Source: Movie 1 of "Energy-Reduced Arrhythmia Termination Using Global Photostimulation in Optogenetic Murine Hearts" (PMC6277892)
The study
The authors keep isolated, Langendorff-perfused hearts of α-MHC-ChR2 mice (channelrhodopsin-2 in cardiac tissue) beating at 37 °C, induce ventricular arrhythmia, and test what blue light over the whole heart surface does to it. Arrhythmia is induced with low-potassium solution, Pinacidil and fast electrical pacing (30 pulses, 30–50 Hz).

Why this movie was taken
It shows surface electrical activity in an induced arrhythmia. Hearts were stained with the red-shifted voltage dye Di-4-ANBDQPQ; Blebbistatin was used to reduce motion. A camera at 1 kHz (133 µm per pixel) recorded the anterior ventricular wall. Colours show the processed, normalised dye signal, pixel by pixel; no colour scale is given, but blue to red is probably low to high. The uniform dark red around the heart is outside the mapped area. Single panel; printed clock 0 to 91 ms; scale bar 2 mm. Whether blue light is on during this clip is not stated.

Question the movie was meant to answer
How do electrical excitation waves move over the heart surface, and does their pattern change with time?

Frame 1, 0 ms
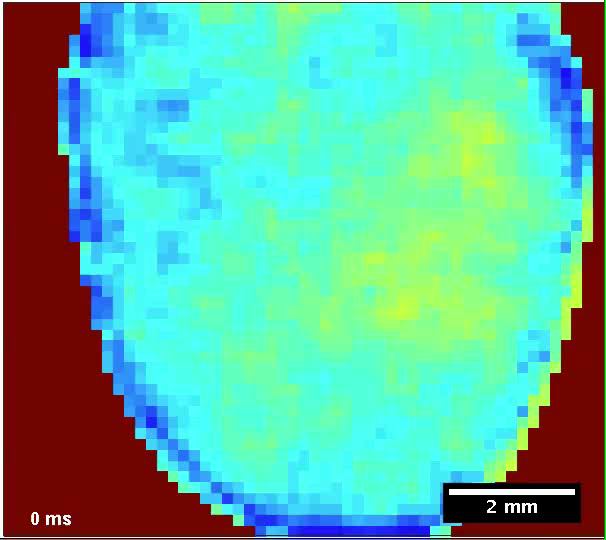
The anterior ventricular wall of this mouse heart is an electrically coupled sheet of cardiomyocytes. Sodium-channel opening depolarises each cell, current through gap junctions brings its neighbours to threshold, and potassium currents then repolarise it. Refractoriness behind the front normally lets each beat sweep the ventricles once and die out. Here, Pinacidil opens K-ATP channels; in this low-potassium mouse model it is used to shorten the action potential and slow conduction (PMC6491897). Low potassium and burst pacing add instability and unidirectional block. Together they shorten the excitation wavelength enough for re-entry to fit in a heart only millimetres across. Di-4-ANBDQPQ reports membrane voltage, and Blebbistatin inhibits myosin so that contraction distorts the signal less. ChR2 could depolarise the myocytes under blue light, but the illumination mark used in the companion movies is absent here, so the heart is probably unlit.

At 0 ms, most of the visible wall sits at a similar low-to-intermediate signal with no sharp wavefront, so no large, strongly depolarised region is evident. A modestly higher patch lies in the mid-wall, probably on the left ventricular side. It could be early activation, fading repolarisation or noise; one frame cannot separate these. The very low rim probably reflects edge or residual-motion effects, not deeply repolarised muscle.

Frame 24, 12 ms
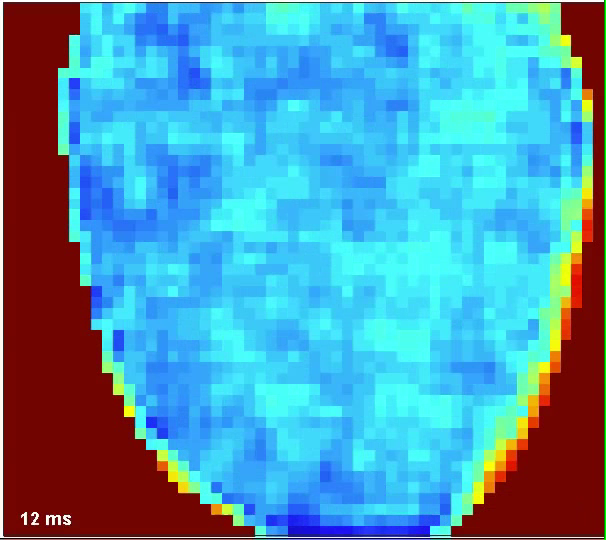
The ventricular myocytes are probably finishing repolarisation together: the signal sinks smoothly across the anterior wall over 12 ms, with no front crossing it. It falls first toward the right ventricular side and apex, and last in the mid-wall patch. That patch fades without spreading, so it was more likely residual depolarisation than early activation. Outward potassium current, enlarged by the K-ATP channels Pinacidil opens, would drive this decline, and sodium channels recovering as voltage falls would make the wall excitable again. Slow baseline drift could add to the fall.

Meanwhile the left lateral rim climbs steadily to a high signal but stays only one or two pixels deep. In mouse ventricle a wave typically covers about half a millimetre per millisecond, so freely conducting tissue should have carried it well inward by now. The rim may be a wave held up by refractory tissue or seen edge-on, but residual motion is at least as likely, especially since the opposite lower rim also rises.

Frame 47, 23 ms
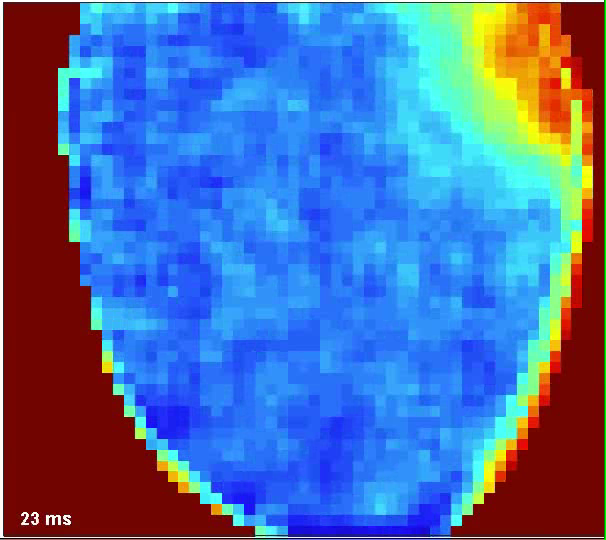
A new activation wave enters the anterior wall from the basal, probably left ventricular, margin. Myocytes there begin depolarising at about 16–17 ms, and by 23 ms a strongly depolarised region has spread toward the apex and mid-wall behind an oblique front. Sodium-channel opening and gap-junction current probably carry it. The rest of the wall kept falling until roughly 19–21 ms and now sits low, so the wave meets largely repolarised muscle.

The front advances only about 0.15–0.2 mm/ms by the stated sampling, or up to about 0.25 if the printed scale bar is right. That is slow beside the half millimetre per millisecond often taken for mouse ventricle, though close to the 0.17 mm/ms estimated from activation latency in hypokalaemic mouse hearts (PMC4774402). Incompletely recovered sodium channels, outward K-ATP current or a convex front could each slow it; depth averaging and filtering broaden its edge.

The wave may be returning from the unseen lateral or posterior wall, as in re-entry, but a focal source or transmural breakthrough remains possible. Such local onset argues against direct ChR2 capture of the whole surface.

The lower left rim still sends nothing inward, which strengthens the motion explanation over a stalled wave.

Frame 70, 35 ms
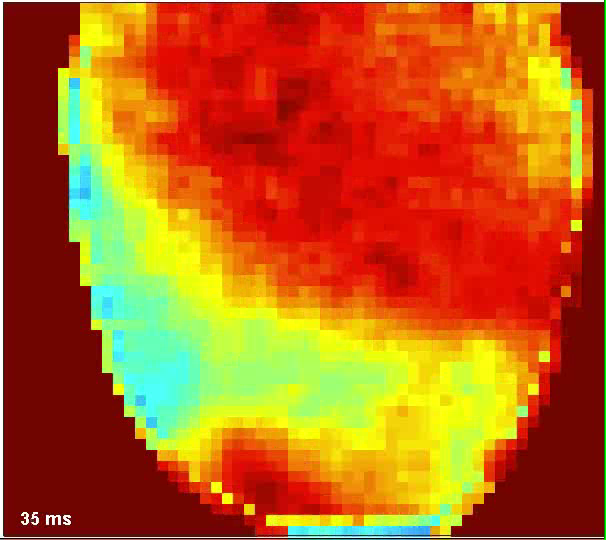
The first wave now sweeps most of the anterior wall, and a second site activates independently near the apex. Between 23 and 35 ms the basal front crosses the mid-wall toward the right ventricular side, staying coherent and speeding up from about 0.2 mm/ms to 0.4–0.5 mm/ms. Further-recovered sodium channels and a flattening front probably help, and a wave rising obliquely from deeper layers would also look faster at the surface.

From about 31 ms, myocytes on the right ventricular side of the apex depolarise strongly while less-activated tissue still separates them from the main front. They could be excited by a wave coming around the apex from the unseen posterior wall, or by transmural or Purkinje breakthrough. The apical wall between also rises diffusely, perhaps because deeper layers activate before the surface, though filtering could contribute. The two fronts are set to converge. The apical site abuts the rim opposite the left lateral edge, so that rim's earlier rise may not have been purely motion.

Myocytes at the basal left ventricular margin, activated first, peak at about 24–25 ms, dip by about 29 ms and then hold a slightly lower level. A quick initial repolarisation followed by a slower phase would give this shape, and current from neighbours still firing could help hold them up.

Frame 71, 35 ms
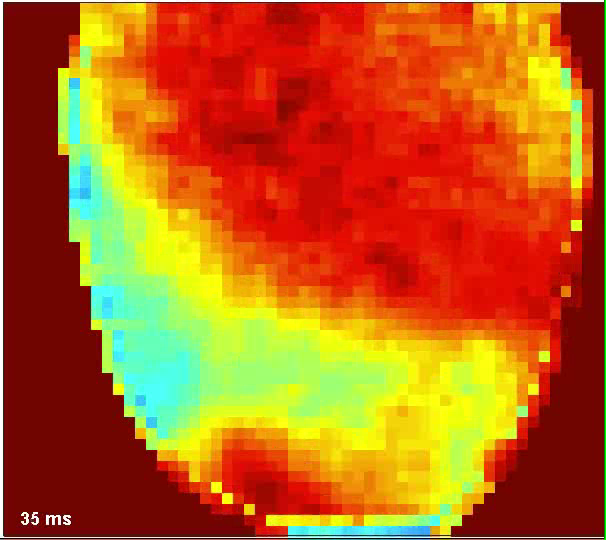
The ventricular wall shows no new electrical activity here, because both frames carry the same 35 ms clock and the same voltage pattern. No biological time has passed, so the halted basal front is not evidence of conduction block, and the steady signal at the basal left ventricular margin does not mean repolarisation has paused there.

The less-depolarised myocytes between the basal front and the apical site still form a band roughly 1 mm wide. At the 0.4–0.5 mm/ms the basal wave has just reached, it alone could cross that band in about 2–3 ms if the muscle is excitable, and an approaching apical front would shorten this further. Whether the two waves then meet and extinguish each other, as colliding waves do when each runs into the other's refractory tissue, can only be judged from later times.

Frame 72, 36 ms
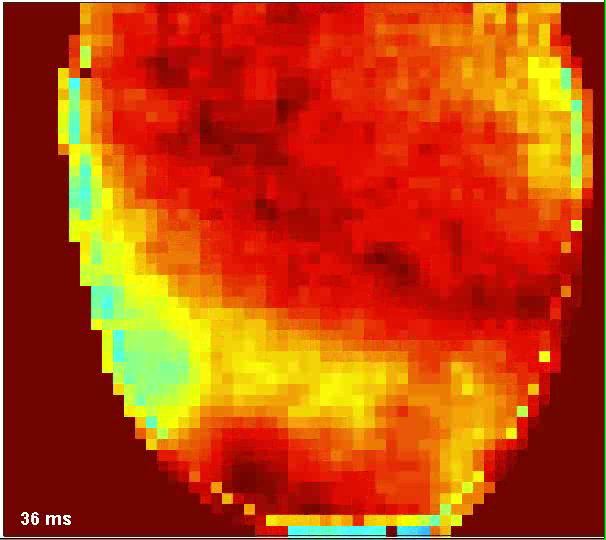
The basal and apical waves are closing on each other, and the myocytes between them are midway through an ordinary upstroke. In 1 ms the middle of the band rises by about 14% of the display range, much as basal right ventricular and apical muscle did at the same stage of their upstrokes. Because the optical upstroke is gradual and both fronts are now only about a millimetre apart, their rising edges overlap and the whole width climbs together. Light collected from depth and deeper layers firing before the surface would both broaden those edges. The waves link first on the left ventricular side of the apex, where the gap is already well depolarised.

The basal front gains about 0.3–0.5 mm, most toward the right ventricular side, although one frame step makes that speed rough. The lateral right ventricular wall above the apex is the least activated muscle, yet it rises too, so it is late rather than blocked. Repolarisation at the basal left ventricular margin barely progresses.

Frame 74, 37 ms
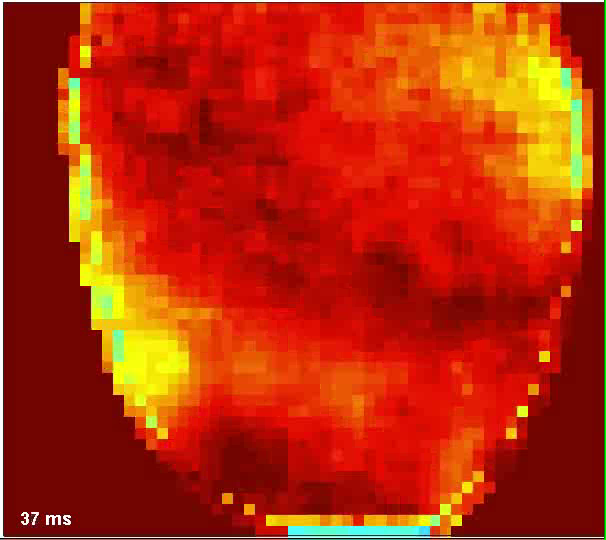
The basal and apical waves have fused, leaving almost no resting myocytes on the anterior wall. The muscle between them climbs to a high signal, leaving only a faint, slightly lower ridge. It was already about two-thirds of the way up at 36 ms and gains another 14% or so of the display range in 1 ms, no faster than the upstroke elsewhere. Two fronts approaching at 0.4–0.5 mm/ms would close a 1 mm band in about 1 ms, so ordinary conduction from both sides is enough to explain the fusion. With refractory tissue behind each front, the waves should extinguish each other here.

The lateral right ventricular wall above the apex is still the least activated muscle, but it rises clearly and shrinks to a small patch, which supports late activation over block.

Repolarisation now spreads inward from the basal left ventricular margin, where the signal dipped within about 10 ms of the upstroke and then held. Those myocytes should regain excitability first, making them a possible re-entry path if a wave survives out of view.

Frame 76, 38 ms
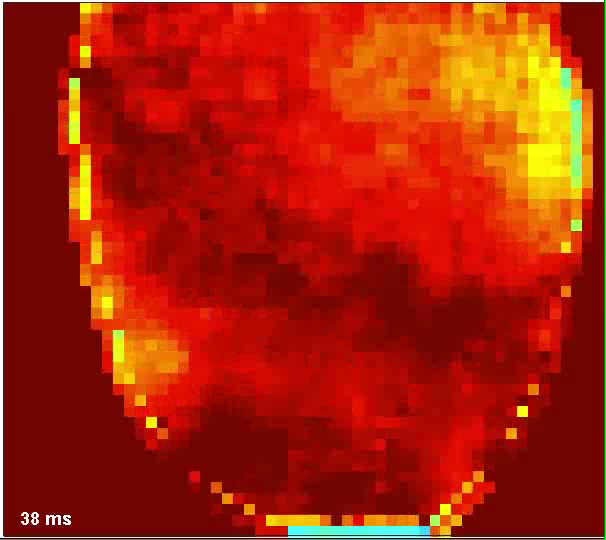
The collision zone finishes depolarising while the muscle activated first is already repolarising, so the anterior wall now holds both ends of one action potential. The slightly lower ridge between the former basal and apical fronts rises almost to the level of its flanks. The lateral right ventricular patch also climbs sharply in 1 ms but remains the least activated muscle away from the base, confirming late activation rather than block. No separate front leaves the seam. That fits mutual extinction, although it is too early to exclude a surviving wave out of view.

The strongest depolarisation shifts from the mid-wall toward the apex and lateral right ventricle. Behind it, the signal falls further at the basal left ventricular margin, and the decline reaches the neighbouring basal wall. Repolarisation is thus roughly following the activation order, as expected if action potentials last about equally long across this wall. Outward K-ATP current probably hastens it, though the basal muscle is only partly repolarised and may still be refractory.

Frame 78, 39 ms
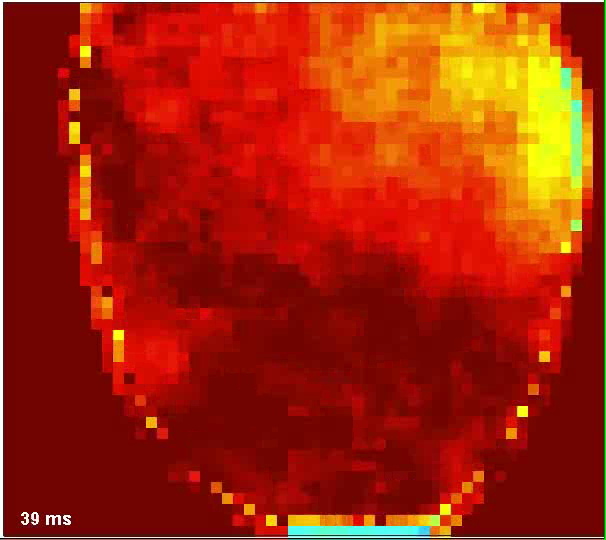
Activation of the visible anterior wall is now nearly complete, about 22 ms after the basal myocytes first depolarised. The collision seam disappears as the muscle on both sides reaches a common high signal across most of the apical half. The lateral right ventricular patch rises again in 1 ms and only slightly lags its neighbours, so this last pocket is also being captured. With no resting muscle left ahead of either front, the waves have probably extinguished each other on this surface.

Behind them, repolarisation deepens slightly at the basal left ventricular margin and spreads across the basal wall and into the mid-wall. The highest signal retreats toward the apex and a narrow lateral right ventricular strip. This wave back is far more gradual than the front, as expected when potassium currents repolarise cells over many milliseconds, although optical blurring also softens it. Even the basal muscle remains partly depolarised, so no clearly recovered path for re-entry is visible yet.

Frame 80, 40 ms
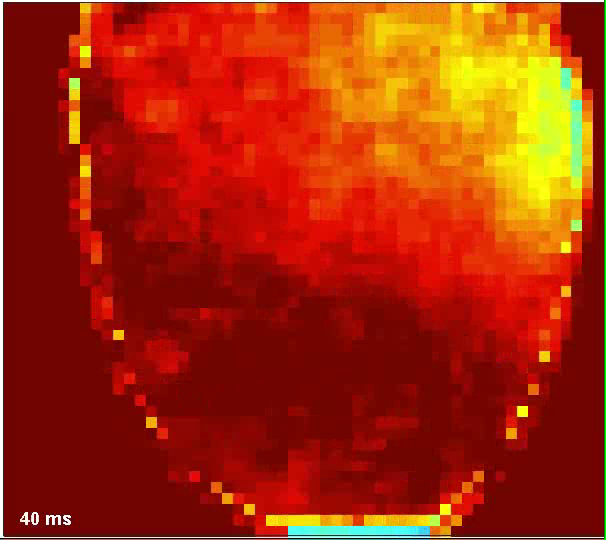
The last pocket of late muscle on the lateral right ventricular wall is now almost fully depolarised. In 1 ms the patch above the apex shrinks to a faint remnant and the wall around it reaches the peak signal, so the visible surface has essentially completed activation.

Repolarisation keeps advancing from the base. The basal left ventricular margin falls slightly further, the decline moves deeper into the mid-wall, and the more basal part of the lateral right ventricular strip leaves its peak. Peak depolarisation is thus confined to a band above the apex, running into the lateral right ventricle. The right ventricular side of the apex, where the second wave first appeared, also dips slightly. If this continues, repolarisation will be closing in from both activation sites, each following its own wave. One frame step of this size could still be noise or residual motion.

No new upstroke appears, and even the basal muscle remains partly depolarised, so re-excitation is not yet evident.

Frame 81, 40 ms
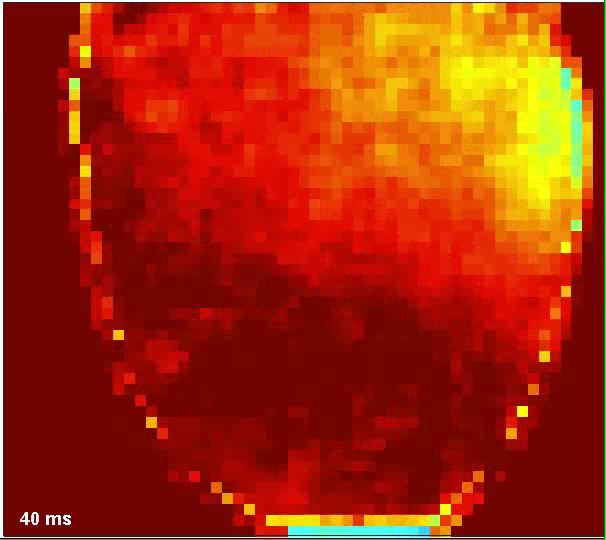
The ventricular wall shows no new electrical activity here: both frames carry the 40 ms clock and the same voltage pattern, so the unchanged signal is not a pause in repolarisation. The slight apical dip noted earlier remains untested.

The held pattern does help set the scale of the wave. Basal left ventricular myocytes fired at about 16–17 ms and are still partly depolarised at 40 ms, so their action potential has lasted at least 23 ms. The front crossed the whole wall in that time, speeding from about 0.2 to 0.4–0.5 mm/ms, so the depolarised stretch behind it is at least as long as the visible wall, about 6–7 mm from base to apex by the stated sampling. That explains how one wave can have its front and back on this surface at once. It also suggests that any re-entrant circuit probably runs around the ventricles, through the unseen lateral or posterior wall, rather than as a small rotor here.

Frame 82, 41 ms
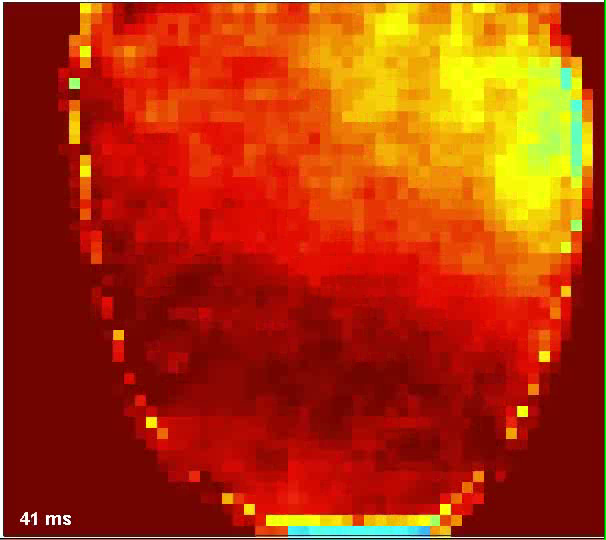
The apical myocytes are now starting to repolarise, so the earlier dip there was probably real. The signal falls further around the right ventricular side of the apex and the decline extends toward the mid-wall. Repolarisation from the base also deepens at the left ventricular margin and advances through the mid-wall and lateral right ventricle. The remaining peak is a patchy band between these two declines, extending toward the left ventricular side of the apex.

The apex peaks about 5 ms after the middle of its upstroke and then turns down. The basal margin did the same, peaking at 24–25 ms after a mid-upstroke near 19 ms. The first, rapid repolarisation of mouse myocytes therefore starts at a similar delay in both places. They differ afterwards: the basal margin held a slightly lower level for several milliseconds and remains above half its range about 22 ms after firing. Depolarising current from the later-firing wall next to it could help hold it up, though a longer action potential of its own is also possible. Even the former collision zone dips slightly in places. No new upstroke is visible.

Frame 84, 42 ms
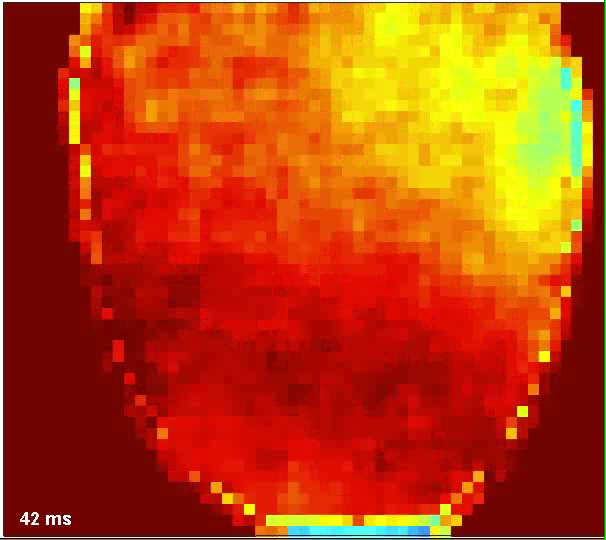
Repolarisation now involves nearly the whole anterior wall, including the former collision zone. In 1 ms the broad peak band above the apex loses signal and breaks into small remnants. The lateral right ventricular muscle just above the apex, the last pocket to be captured, stays highest. That fits each region turning down according to when it fired, so the late muscle extends the depolarised phase there.

Levels also fall at the base, across the mid-wall and at the apex. Some intermediate levels shift by more than 1 mm, too far in 1 ms even for the 0.4–0.5 mm/ms of the late wavefront. Neighbouring myocytes are probably each repolarising through their own potassium currents along a shallow voltage gradient, rather than passing on a signal as in the upstroke. The collision zone turns down only about 5 ms after firing, supporting rapid early repolarisation, although such a widespread step could include baseline or residual-motion change.

The basal left ventricular margin remains the most recovered muscle but is still intermediate, and no new upstroke appears.

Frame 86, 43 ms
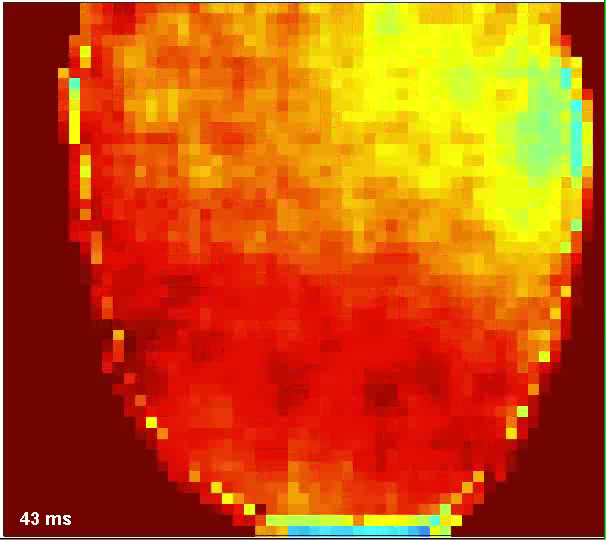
Repolarisation continues across nearly the whole anterior wall, and this second widespread fall in a row makes the one at 42 ms less likely to be noise. The strong depolarisation above the apex breaks up further: only small islands in the former collision zone and a narrow strip of late-firing lateral right ventricle stay near peak. The apical decline also deepens and widens, so this late muscle is being closed in from both sides.

The step in signal across the mid-wall, between the more repolarised basal half and the apical half, barely moves while levels fall on both sides. That supports myocytes repolarising in place through their own potassium currents, offset by their firing times, rather than a recovery wave passed from cell to cell. Gap junctions would smooth differences between neighbours.

The basal left ventricular margin, about 26 ms after firing, falls only slightly and remains intermediate, so it is probably still partly refractory. No new upstroke appears.

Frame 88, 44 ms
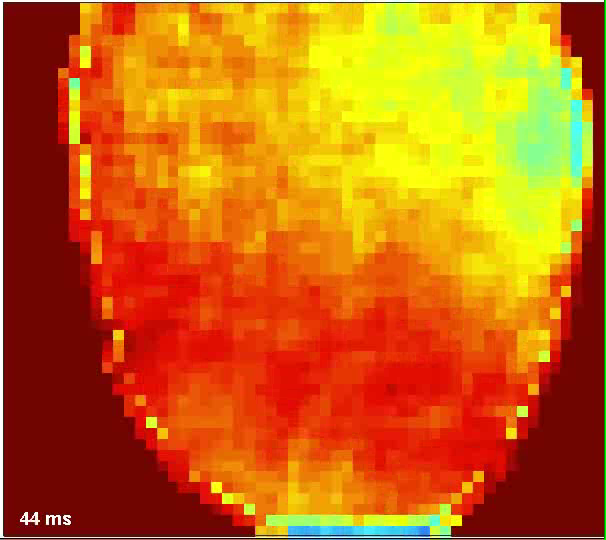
The late-activated myocytes have now joined the repolarisation. In 1 ms, the lateral right ventricular strip above the apex and the former collision zone both drop from near-peak, leaving only thin remnants. The decline from the apex also climbs further up the right ventricular side.

Repolarisation is fastest in this recently fired apical half, while the basal left ventricular margin, about 27 ms after firing, barely changes. Mouse ventricular action potentials typically fall quickly at first, through transient outward potassium current, then slow into a low tail. The two regions may simply be at different points on that curve, although pixel-by-pixel normalisation makes fall rates hard to compare.

The voltage step across the mid-wall stays in place but softens as the apical side catches up, narrowing the difference that could drive current back into the basal muscle. The base is not yet clearly recovered, and no new upstroke appears.

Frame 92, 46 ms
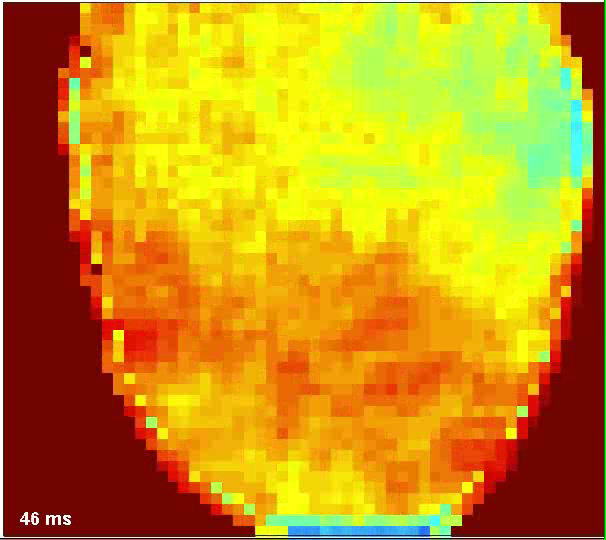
The whole anterior wall is now in synchronised repolarisation. Over 2 ms the apical half falls by roughly a tenth of the display range, from near-peak to moderately high, so it is well into its decline but still mostly depolarised. The basal right ventricular wall drops as well, over an area too wide for a wave even at 0.4–0.5 mm/ms, which again favours myocytes repolarising through their own potassium currents. The basal left ventricle falls more slowly, but its low region widens, so its recovery is continuing rather than stalled.

Two small pockets lag. The one on the lateral right ventricle, among the last muscle captured, fits late firing. The other, on the left ventricular side of the apex, lies where the waves linked first, so activation order alone does not explain it. Those cells may have locally longer action potentials, although motion near the rim could hold the signal up.

Voltage differences across the wall are narrowing, leaving less current to re-excite the base. No new upstroke appears, and the wall is probably still partly refractory.

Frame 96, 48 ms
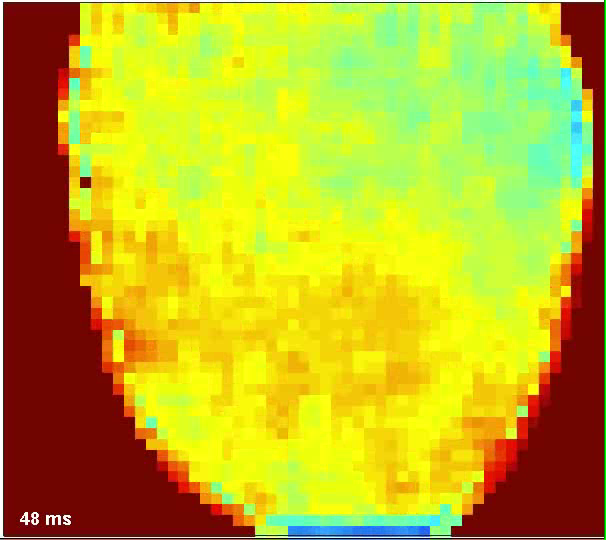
Repolarisation is levelling the voltage across the anterior wall, because the apical myocytes, which fired later, are falling faster than the base. Over 2 ms the apical half drops in two steps from moderately high to intermediate, and the mid-wall boundary becomes a shallow gradient. The low basal left ventricular region widens toward the mid-wall but deepens only slightly about 31 ms after firing. This fits a slow late phase of the action potential there, with potassium current, probably including K-ATP current, still bringing voltage down.

Both lagging pockets fall too. The lateral right ventricular one shrinks to a small remnant, as expected of late-firing muscle. The one on the left ventricular side of the apex fades toward the persistently high rim, so edge motion now seems likelier than the locally long action potentials I suggested.

With smaller voltage differences, less current can re-excite the base. No new front appears, but sodium-channel recovery cannot be judged from this signal.

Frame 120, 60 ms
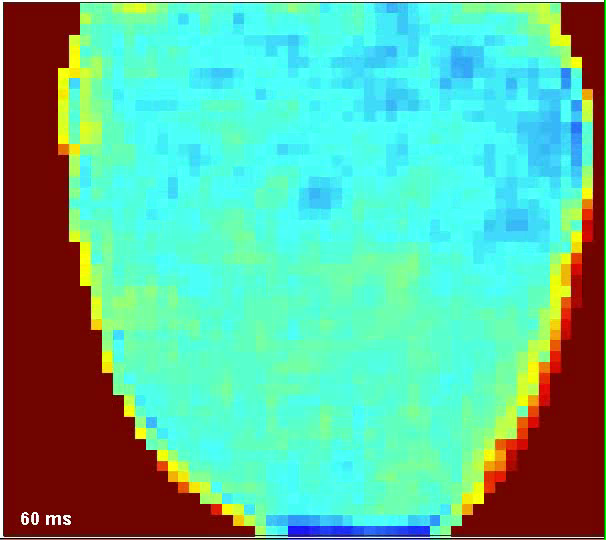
The anterior wall myocytes are completing the late, slow phase of repolarisation together, and the muscle is moving back towards excitability. Over 12 ms the signal falls smoothly from intermediate to low without a travelling edge, as expected if each cell is drawn down by its own potassium currents, probably including K-ATP current. The apical half falls further than the base, so the mid-wall gradient nearly flattens. The basal left ventricle remains lowest, still declining about 43 ms after firing, which supports a long, low tail there. Smoothing by gap junctions and slow baseline drift could contribute.

The late-firing lateral right ventricular pocket is the last to fade, while the pocket on the left ventricular side of the apex disappears as its rim stays high, supporting edge motion there.

Scattered low islands at the base are probably pixel noise. No new front appears, but much of this wall may now be able to conduct one, since sodium channels can recover before the tail ends.

